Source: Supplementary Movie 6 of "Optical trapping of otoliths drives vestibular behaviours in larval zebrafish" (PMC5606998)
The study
The authors focus an infrared laser (1064 nm optical trap) on the utricular otoliths (ear stones, about 55 µm across) of stationary larval zebrafish, and film the tail and eyes to study how the vestibular system uses signals from each ear.

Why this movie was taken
It belongs to the eye-tracking experiments, in which trap position and power are varied. Here a 600 mW trap is aimed at the centre of the right otolith, as a control for trap position and for effects of the laser light itself. The larva is a 6-day-old nacre mutant ("Fish 2"), held dorsal side up in agarose with the tail free. Single greyscale dorsal view of the head through a 20X objective, without a fluorescent marker; the eyes are the large dark ovals at the top and the otoliths the small round bodies lower down. Eye position is tracked from pigment landmarks. The protocol uses 1 s trap exposures with 9 s between trials; the trap-on frames, frame interval and scale are not printed, and whether the clip joins several trials is unsure.

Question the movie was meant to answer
Do the eyes change position when the trap is aimed at the otolith's centre, and if so, how?

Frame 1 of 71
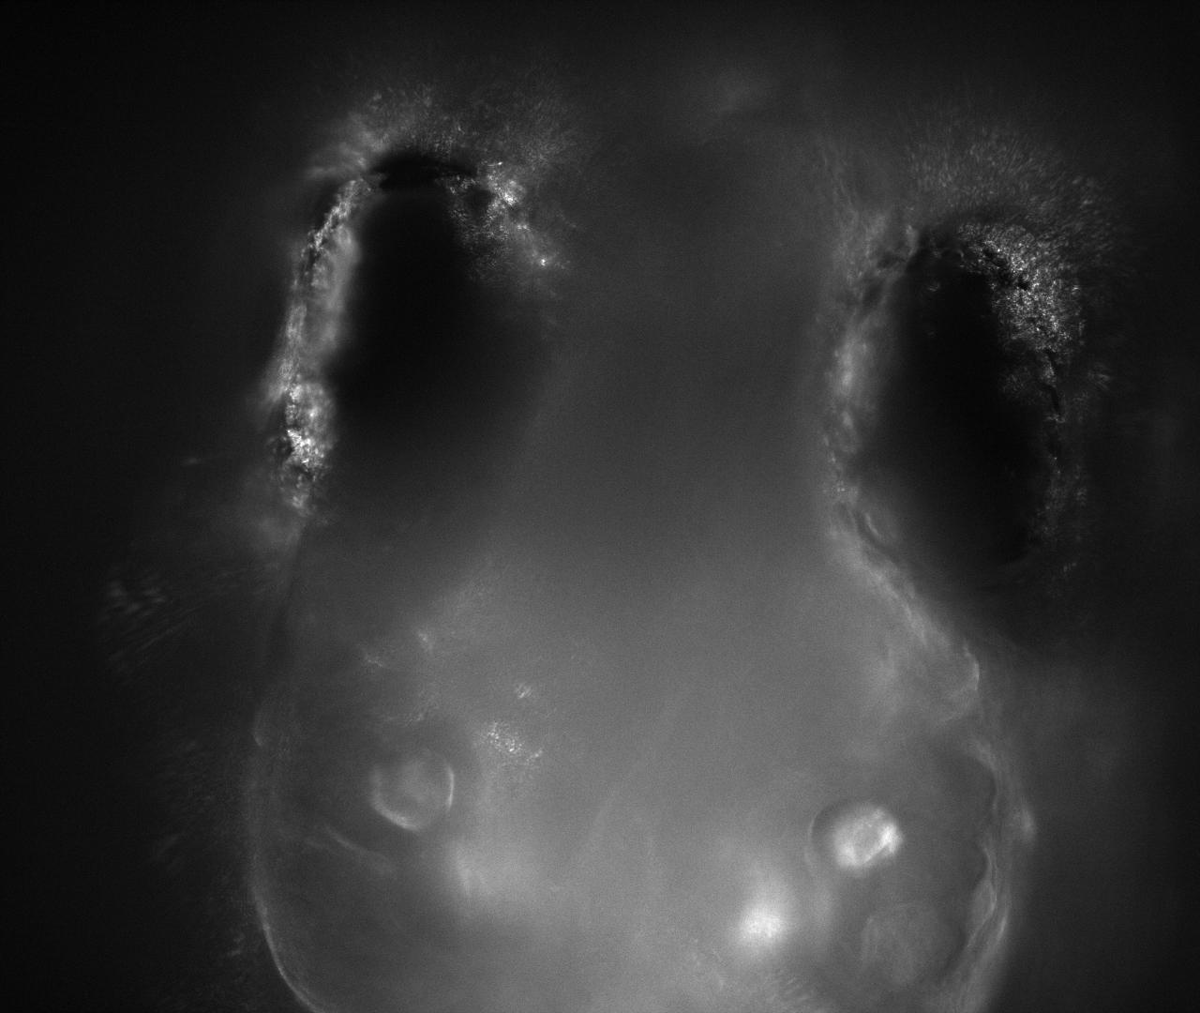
In this larva, each inner ear senses gravity and acceleration through its utricle, where a calcium carbonate otolith rests on a patch of hair cells. When the head tilts or accelerates, the dense stone lags and shears the hair bundles, changing transmitter release onto vestibular afferents. In larval zebrafish, hindbrain neurons, notably in the tangential nucleus, relay this signal to the motor neurons of the eye muscles, which counter-rotate the eyes to steady gaze.

Here the head is held still, so an infrared trap stands in for gravity. Aimed at the otolith's centre, it should give little net sideways pull, although some axial push, warming or light detection remains possible. An eye movement would therefore need explaining by one of these.

Both ears look intact, each with a rounded otolith inside a clear otic capsule. One stone is brighter and the two sides look unequal, probably because the head is slightly rolled or the focus differs; this frame alone cannot show whether the trap is on. Nacre larvae lack skin melanophores but keep the dark retinal pigment epithelium, and reflective, probably iridophore, pigment rims both eyes, providing landmarks for rotation. This frame sets the reference eye posture; no response can be judged yet.

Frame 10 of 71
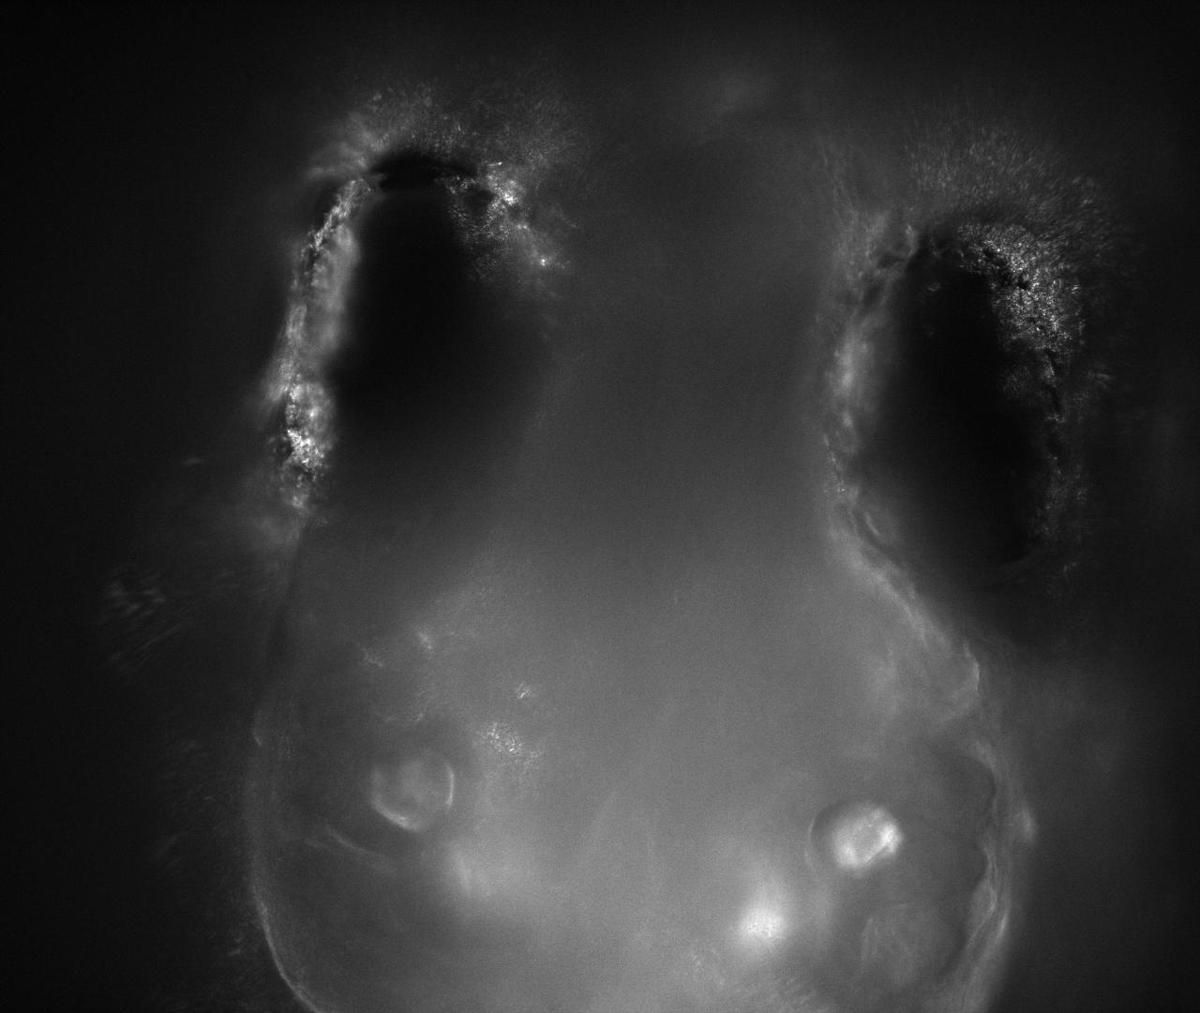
The larva makes no saccade in this interval, but its gaze is not perfectly still: the eye on the side of the brighter otolith turns slowly nasalward, its outer edge moving forward and its front edge inward, by about 0.1° relative to the head. The other eye holds its position. A steady eye is an actively held one, with its muscles kept under tonic drive by hindbrain integrator and vestibular inputs. In other larval zebrafish the integrator is leaky and eyes drift after saccades in the dark, not equally in the two eyes (PMC5050213), so a spontaneous drift of this kind is a likely cause here.

Both otoliths stay in place within their capsules. That does not prove the hair cells were undisturbed, because bundles respond to submicrometre deflections that could escape notice at this magnification.

Nothing marks when the trap is on, so this may be either a pre-stimulus baseline or an exposure without a strong effect. The head is firmly held, so movement of the eye landmarks against the ears is true eye movement, and any later response must be judged against this slow drift.

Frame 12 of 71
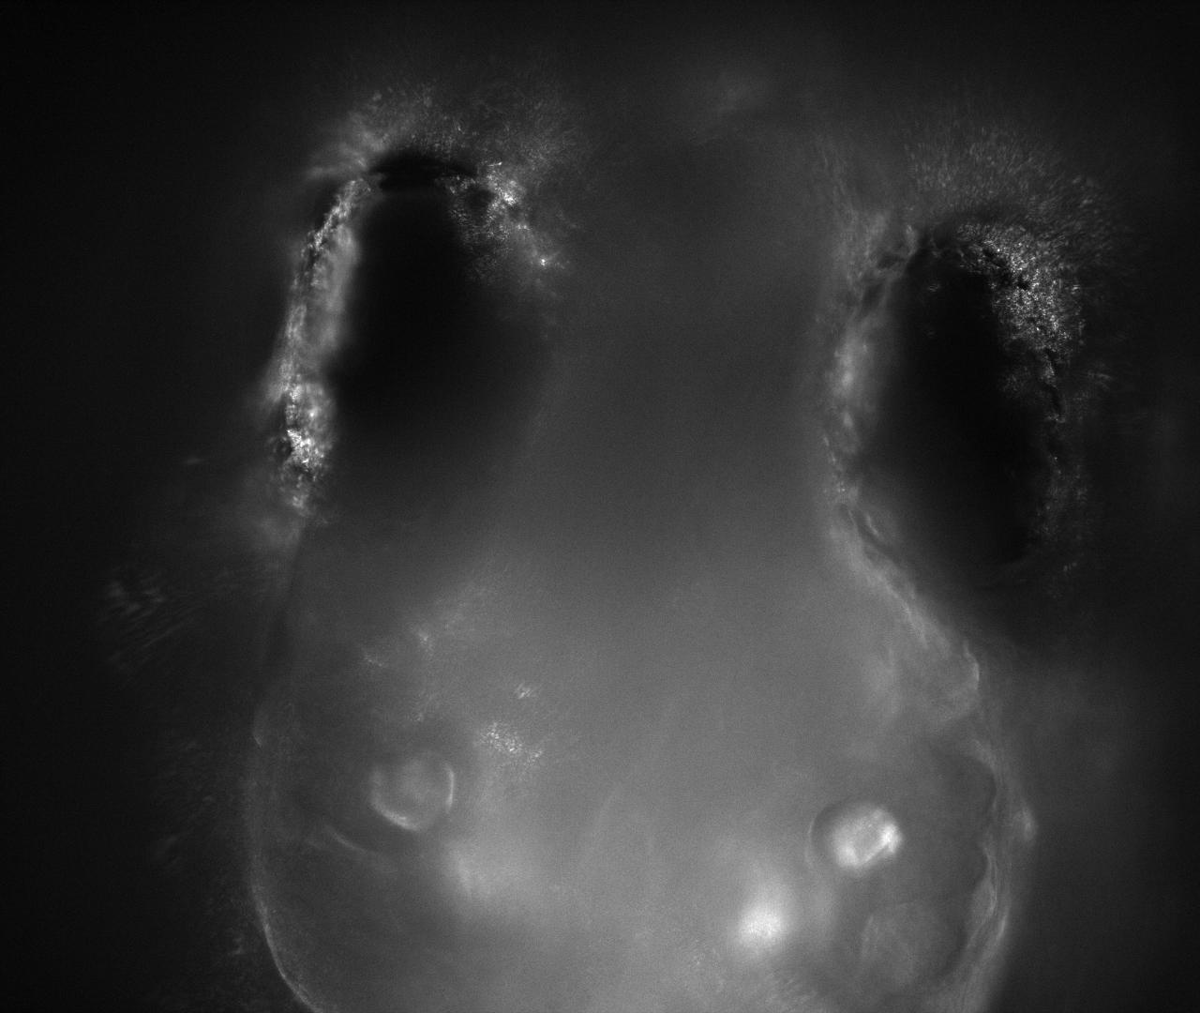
The larva still makes no saccade, and over these two frame steps neither eye turns by more than about 0.02°, which is no faster than the slow nasalward drift already under way in one eye. The motor drive to the eye muscles has therefore probably not changed abruptly.

Both otoliths stay seated in their capsules, without a resolvable shift. If the trap is on, this fits the expectation that a centred trap pulls little sideways on the stone. However, a vestibulo-ocular response that has just begun could still be too small to see. Without a trap-on marker, this quiet cannot separate baseline from a failed response, and it does not yet rule out axial push or heating as a stimulus.

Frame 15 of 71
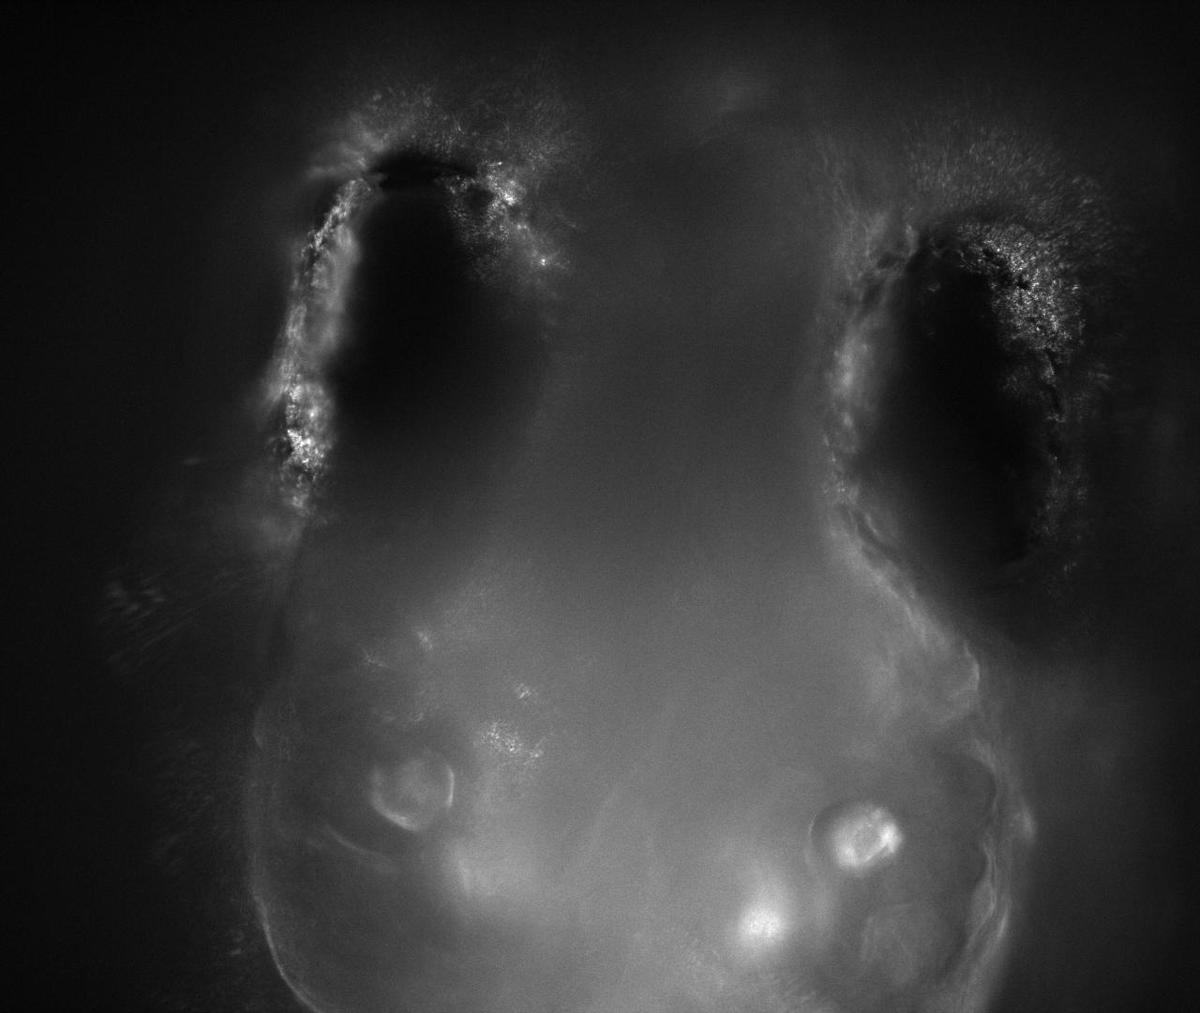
The larva makes no spontaneous saccade over these three frame steps, and the slow nasalward turn of the eye beside the brighter otolith continues at about 0.01° per frame, while the other eye holds its place. Such a small, smooth and one-sided drift looks like imperfect gaze holding rather than a reflex. Both otoliths stay seated. Their apparent offsets are no larger than the flicker between neighbouring frames, so they give no evidence that a stone was pulled.

The run of frames without a saccade now extends from the start of the clip. Larval zebrafish do make spontaneous saccades in other work, so this is a useful quiet baseline, provided the drift is allowed for. If the trap was on here, the lack of any abrupt movement would argue against strong vestibular drive from heating or axial push. With no on-marker, however, that remains a guess.

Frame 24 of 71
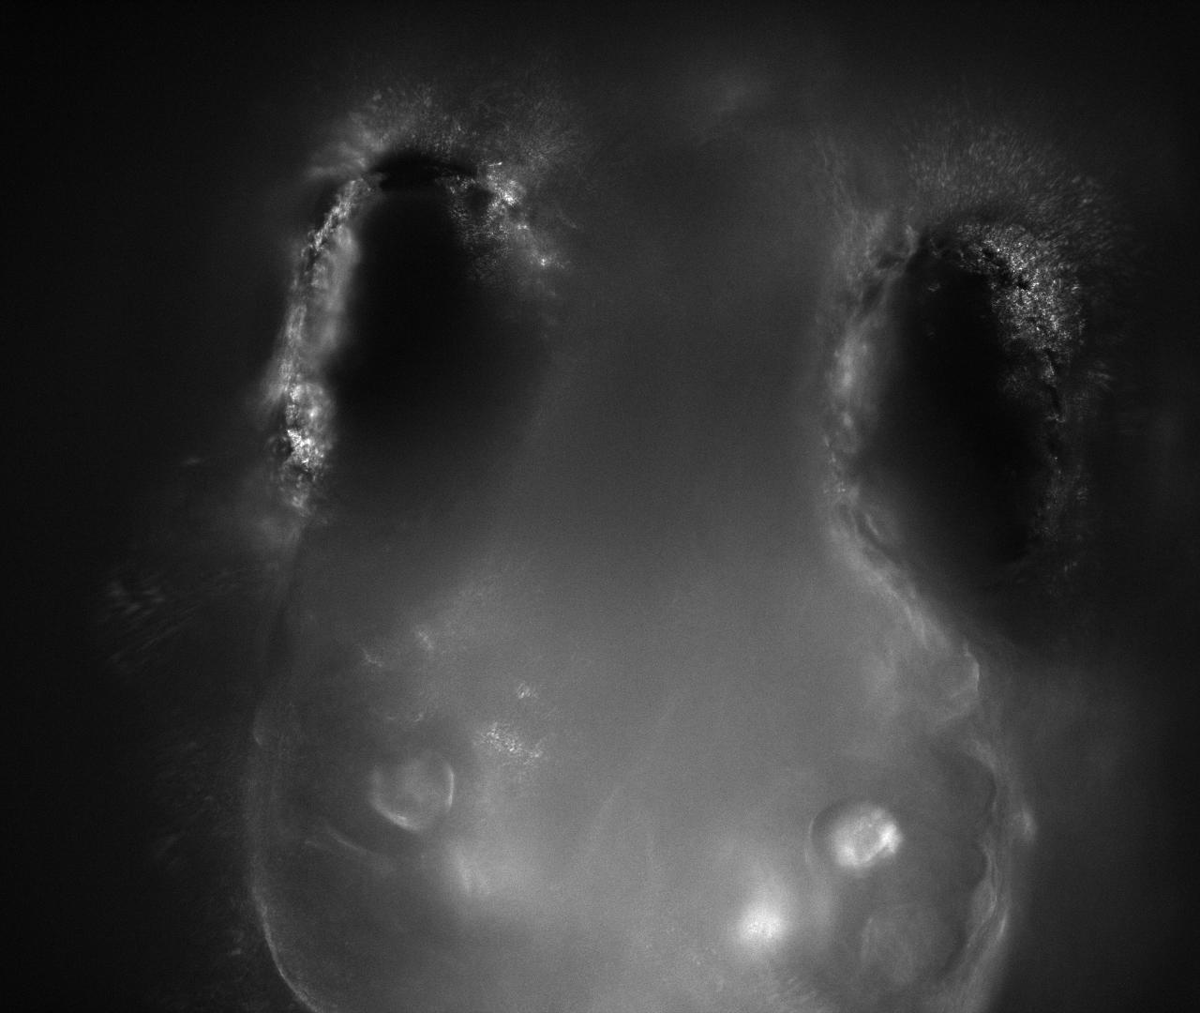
The larva's eyes now differ: one holds its position, while the eye beside the brighter otolith keeps turning slowly nasalward and has moved about 0.24° since the first frame. There is no saccade, step or return, so the neural command is probably relaxing slowly in one eye rather than responding to a stimulus. Both otoliths remain seated, with no resolvable sideways displacement.

The hindbrain region between the ears, and the ear on one side, brighten and dim rhythmically about every six frames. This is probably the heartbeat, pushing blood through vessels out of focus and jostling the tissue slightly; it does not turn the eyes.

The longer run shows that the drift is smooth and began before anything visible happened to the otoliths. It still cannot separate a waiting period from a trap exposure without a strong effect, so axial push, warming and light detection remain untested unless the trap was on during these frames.

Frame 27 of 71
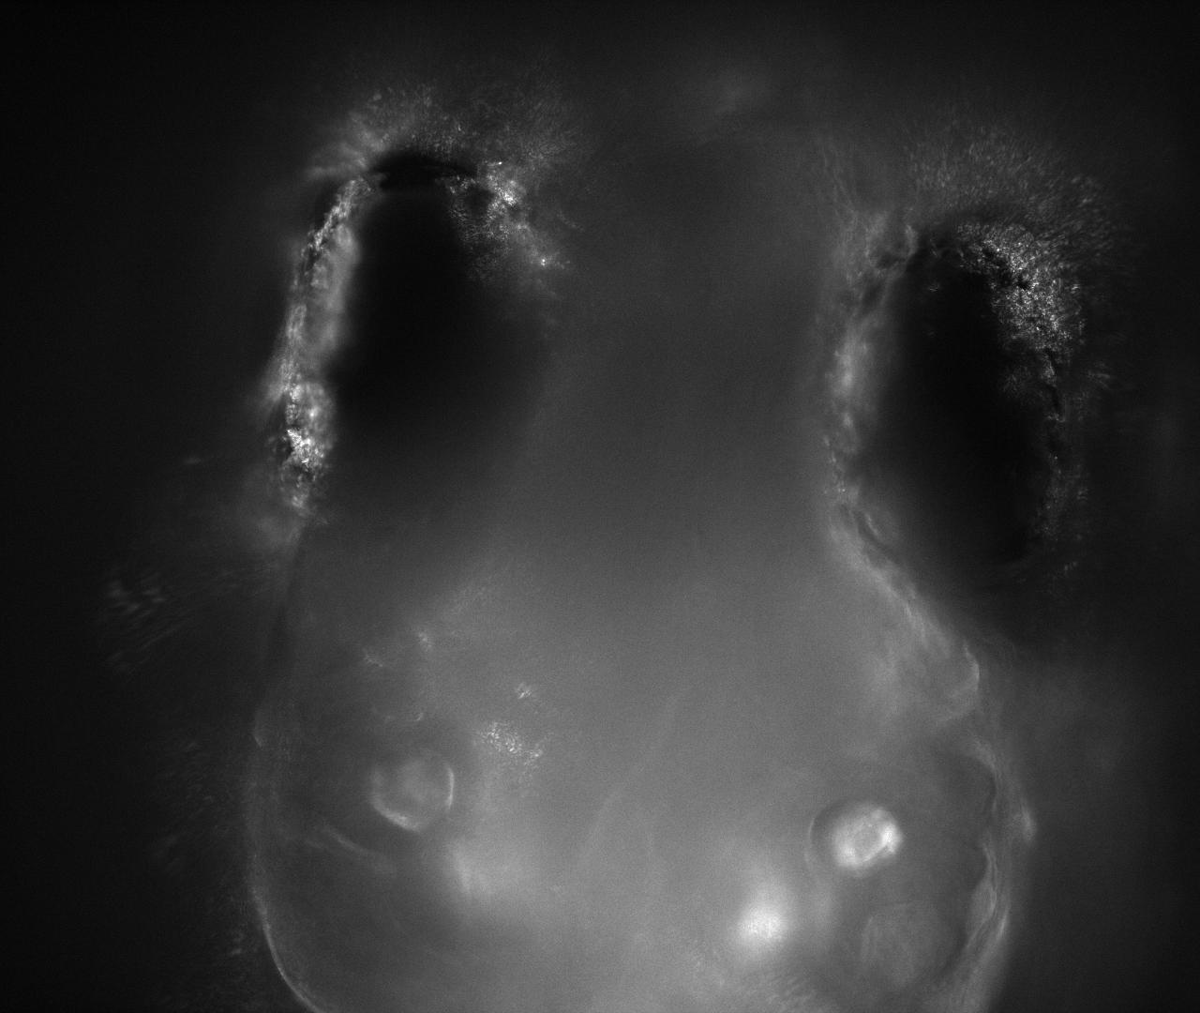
The larva makes no abrupt eye movement over these three frame steps. One eye holds its position, and the slow nasalward drift of the other continues at its earlier rate, so the balance of drive to the eye muscles probably has not changed suddenly. Both otoliths stay seated in their capsules with no lasting displacement.

The brightness of the hindbrain between the ears goes on rising and falling at an interval of about six frames. This supports the reading of a heartbeat moving blood through out-of-focus brain vessels, though flow cannot be traced from frame to frame, and it gives no sign of a motor response.

The interval adds no new test of the trap, because nothing shows whether it was on. It only extends the slow, steady trend against which a later rotation of one or both eyes can be judged.

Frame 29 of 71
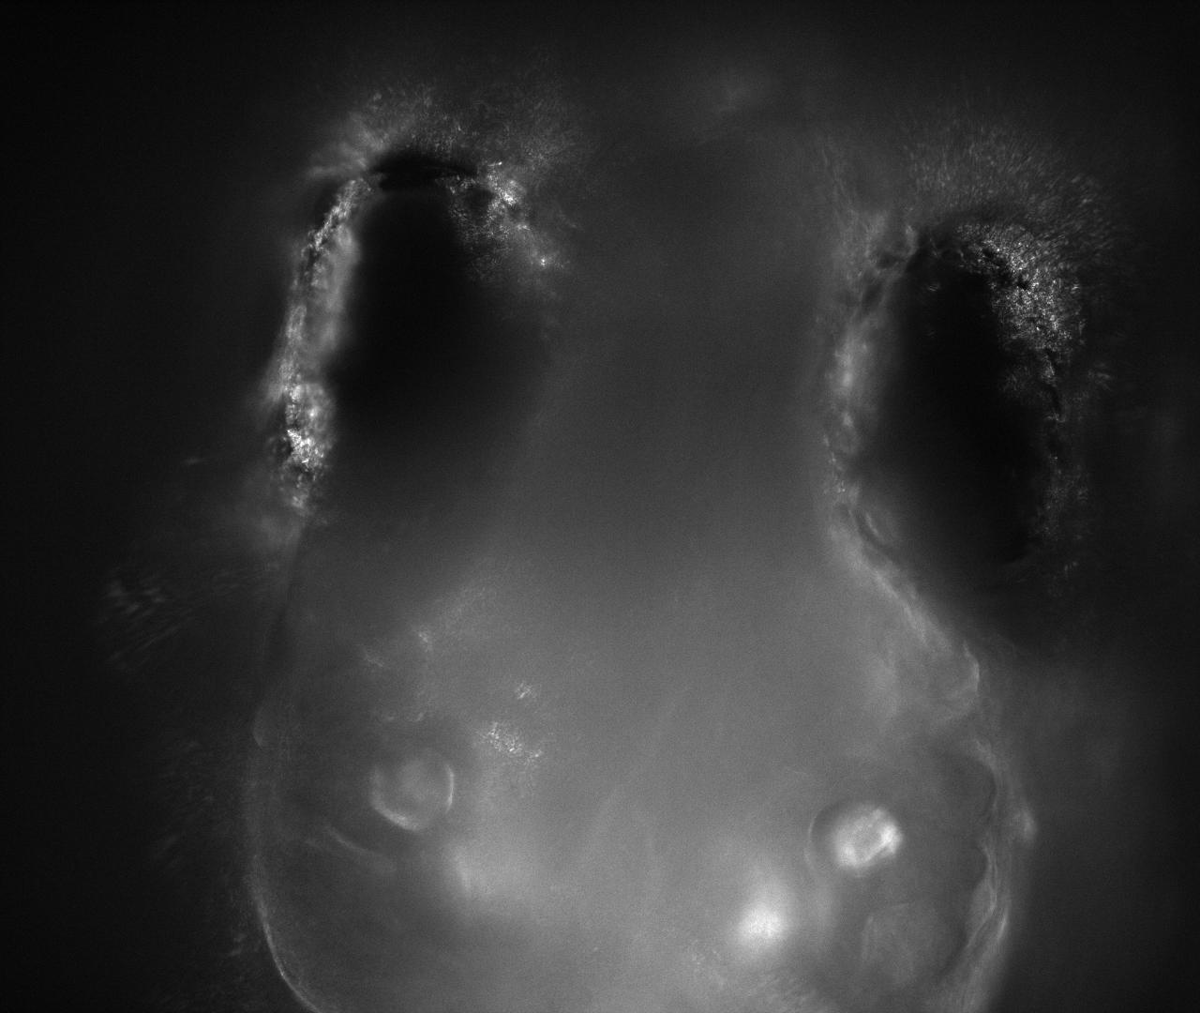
The larva's gaze control shows no abrupt change over these two frame steps: neither eye turns by more than a few hundredths of a degree, in keeping with the slow drift of one eye seen so far. The drive to the eye muscles has therefore probably not been disturbed. Both otoliths remain seated in their capsules, without a resolvable displacement.

The other variation is the rhythmic brightening and dimming of the hindbrain, probably with the heartbeat. It is not accompanied by an eye rotation, so it is not evidence of a motor response.

An interval this short could miss the start of a slow vestibulo-ocular rotation, and nothing shows whether the trap is on. It therefore extends the reference trend, but it does not yet show whether the centred trap leaves the hair cells unstimulated.

